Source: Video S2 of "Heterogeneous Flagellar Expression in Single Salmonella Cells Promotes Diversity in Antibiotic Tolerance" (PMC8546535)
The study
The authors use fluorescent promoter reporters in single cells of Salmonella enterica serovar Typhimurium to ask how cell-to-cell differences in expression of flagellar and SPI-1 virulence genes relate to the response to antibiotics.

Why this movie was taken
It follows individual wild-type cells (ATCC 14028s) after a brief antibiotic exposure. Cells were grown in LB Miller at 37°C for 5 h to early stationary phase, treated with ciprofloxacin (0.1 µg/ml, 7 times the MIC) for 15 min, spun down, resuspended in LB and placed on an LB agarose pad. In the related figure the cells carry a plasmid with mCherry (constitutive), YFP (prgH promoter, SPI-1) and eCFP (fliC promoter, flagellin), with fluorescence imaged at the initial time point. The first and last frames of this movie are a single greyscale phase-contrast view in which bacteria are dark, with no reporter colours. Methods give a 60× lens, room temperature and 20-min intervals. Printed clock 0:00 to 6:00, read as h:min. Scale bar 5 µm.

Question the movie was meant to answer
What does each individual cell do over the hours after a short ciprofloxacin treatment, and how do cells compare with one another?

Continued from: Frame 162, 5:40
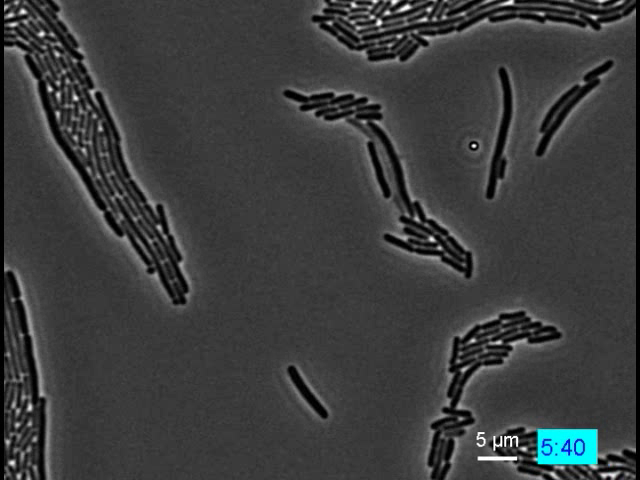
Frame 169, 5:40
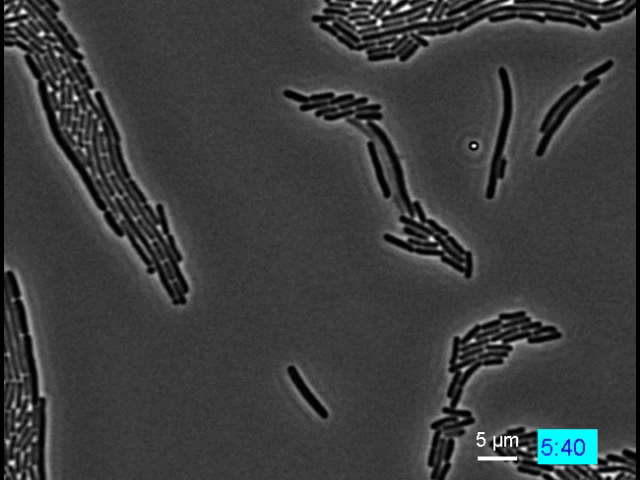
No biological time passes here: the clock stays at 5:40 and every cell keeps its length, position and septa, so this is the same exposure held on screen. It neither supports nor weakens the arrest I inferred for the smaller solitary rod (about 8 µm), the static trio members, the filament by the particle or the right-hand group.

What stays open is whether those cells are dormant, still repairing or dead. The solitary rod and the particle filament remain dark and smooth-edged and look somewhat thicker than the newly divided rods, so their envelopes probably still hold dense cytoplasm. That argues against lysis but does not show viability, and part of the contrast may come from phase halo, which lightens packed cells. The pale filament beside the long trio sibling is likewise unresolved. Only a later exposure could show whether it fades further, or whether any arrested cell resumes growth.

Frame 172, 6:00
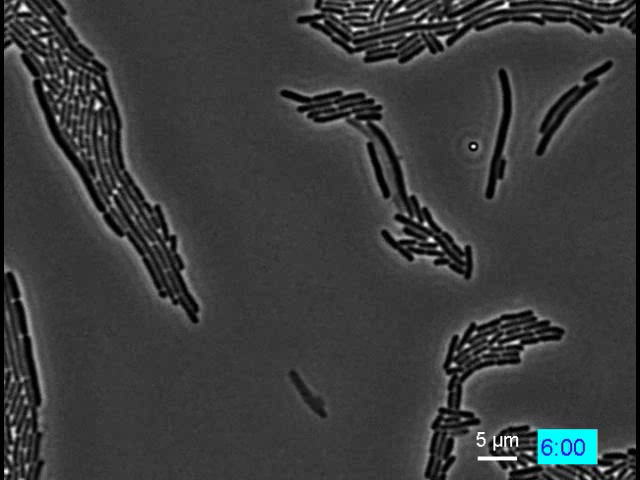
The smaller solitary rod has lysed, the first clear lysis in this movie. It was dark and smooth-edged at 5:40; now it is a pale ghost still about 8 µm long, with a ragged bulge near one end. Its envelope has failed and let out most of the dense cytoplasm, perhaps through that bulge. For this cell, arrest was not dormancy that led to recovery. Its only forewarning was a loss of about 0.5 µm in length over the 40 minutes before, which may mean it was already losing turgor.

The trigger is not visible. Unrepaired chromosomes may have led to envelope failure, or SOS may have induced a prophage: strain 14028 carries four, and Gifsy-1 lysis genes lower its survival after ciprofloxacin [PMC10433948]. Lambda-like phages usually lyse about an hour after induction, so lysis this late would be slow for simple induction by the original pulse.

The particle filament, the right-hand group and the static trio members stay dark and unchanged, and the trio's pale filament has not faded further. Lysis is therefore not synchronous among arrested cells. Recovered lineages keep growing: the left pair's tip advances about 3 µm, and cells in the trio's lower cluster have lengthened, divided and splayed apart.

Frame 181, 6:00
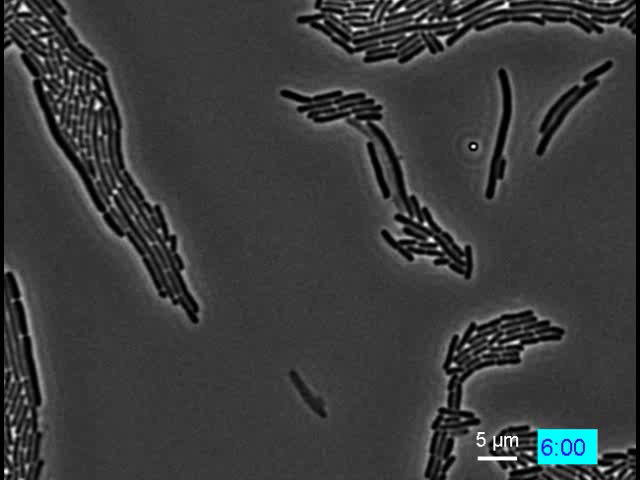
No biological time passes here: the clock stays at 6:00 and every cell keeps its length, position and septa, so this is the same exposure held on screen. It cannot show whether the lysed solitary rod loses more cytoplasm or whether other arrested cells follow it.

With the printed clock at its end, the fates stand apart. Some lineages repaired enough to regain repeated division and now form packed families of short rods. The particle filament and the long right-hand cell each divided once, near one end, and then stopped; they and their end cells, the right-hand sister and the static trio members remain dark and do not grow, and one rod is a ghost. These outcomes split even among kin: the long trio sibling lies between two multiplying clusters. Chance differences in DNA breaks, repair or chromosome inheritance probably contribute alongside each founder's starting state. Whether flagellar or SPI-1 expression predicted fate cannot be read from phase contrast. The intact arrested cells may still be repairing, dormant or dead.

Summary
Ciprofloxacin traps gyrase and topoisomerase IV on cut DNA. From other work, the resulting breaks induce the SOS response, whose inhibitor SulA blocks FtsZ; no SOS reporter is shown here. At 0:00 eleven compact rods return to fresh LB. All lengthen by 1:00, when one founder divides, probably with a divisome already committed. By 1:40 most cells elongate without dividing, so envelope growth continues while division is held back. Sustained division returns to one branch of that founder's family at 2:20-2:40, to one trio member by 2:40 and to the left pair by 3:00, often by releasing short cells from filament ends. From 4:20 to 6:00 the recovered lineages cycle steadily as short rods, probably with repaired, segregating chromosomes and low SulA. E. coli surviving ofloxacin likewise filament, then septate at several sites [PMC6414640]. Other cells slow and stop: the long trio sibling near 13-14 µm, the short trio member near 7.5 µm, the smaller solitary rod near 8.5 µm, the right-hand pair, and the filament by the particle, which sheds one small cell at 3:40 and stops near 17 µm by 4:40. The smaller solitary rod lyses between 5:40 and 6:00.

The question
This movie answers it partly. Early filamentation is common (1:40-3:00), then fates separate (2:40-6:00). The lower-left founder, the larger solitary rod, one trio member and at least one of the left pair found multiplying lineages. Six founders do not: the smaller solitary rod, the short and the long static trio members, the particle rod and both right-hand cells. Two of these release one end cell that does not grow. The left pair's other founder probably became the outer filament of about 17.5 µm, but its ancestry is ambiguous. Families leave the field, two more grow in from outside (from 2:00 and 2:40), and there is no untreated control. Phase contrast cannot distinguish dormant from dead cells or link fate to flagellar or SPI-1 expression.

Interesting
First, filaments often divide near their ends first, but only some end cells proliferate (3:00-5:00). Even in the multiplying trio family the first end cell shed most likely stays near 3 µm to 6:00. Separable chromosomes near the ends may permit septa before the middle is repaired. Alternatively, Min proteins form repeating zones in long cells and can position septa without DNA [PMC4429545]. The pattern is clear; the cause is a guess. Imaging labelled nucleoids with FtsZ and MinD, and following each end cell, would test it.

Second, arrested cells may fail late, and shortening may come first. The smaller rod loses about 0.5 µm from 5:00 to 5:40, then lyses; the right-hand filament drops from about 14 to 12 µm at 5:20 and stays short but intact, while the particle filament does not change. Lysis and shortening are clear; turgor loss is uncertain. Propidium iodide, a membrane-potential dye, longer imaging and prophage-cured cells would separate envelope failure, death and phage lysis.

Third, founder size did not predict fate in the two small solitary rods: the shorter, about 2.1 µm, founded a large family, while the 2.6 µm one stalled and lysed. They lengthened almost equally until about 2:20, then one sped up and the other slowed. Differences in chromosome copies or breaks could explain this, but two cells cannot establish it. Tracking many founders with SOS and Gam-GFP break reporters would help.

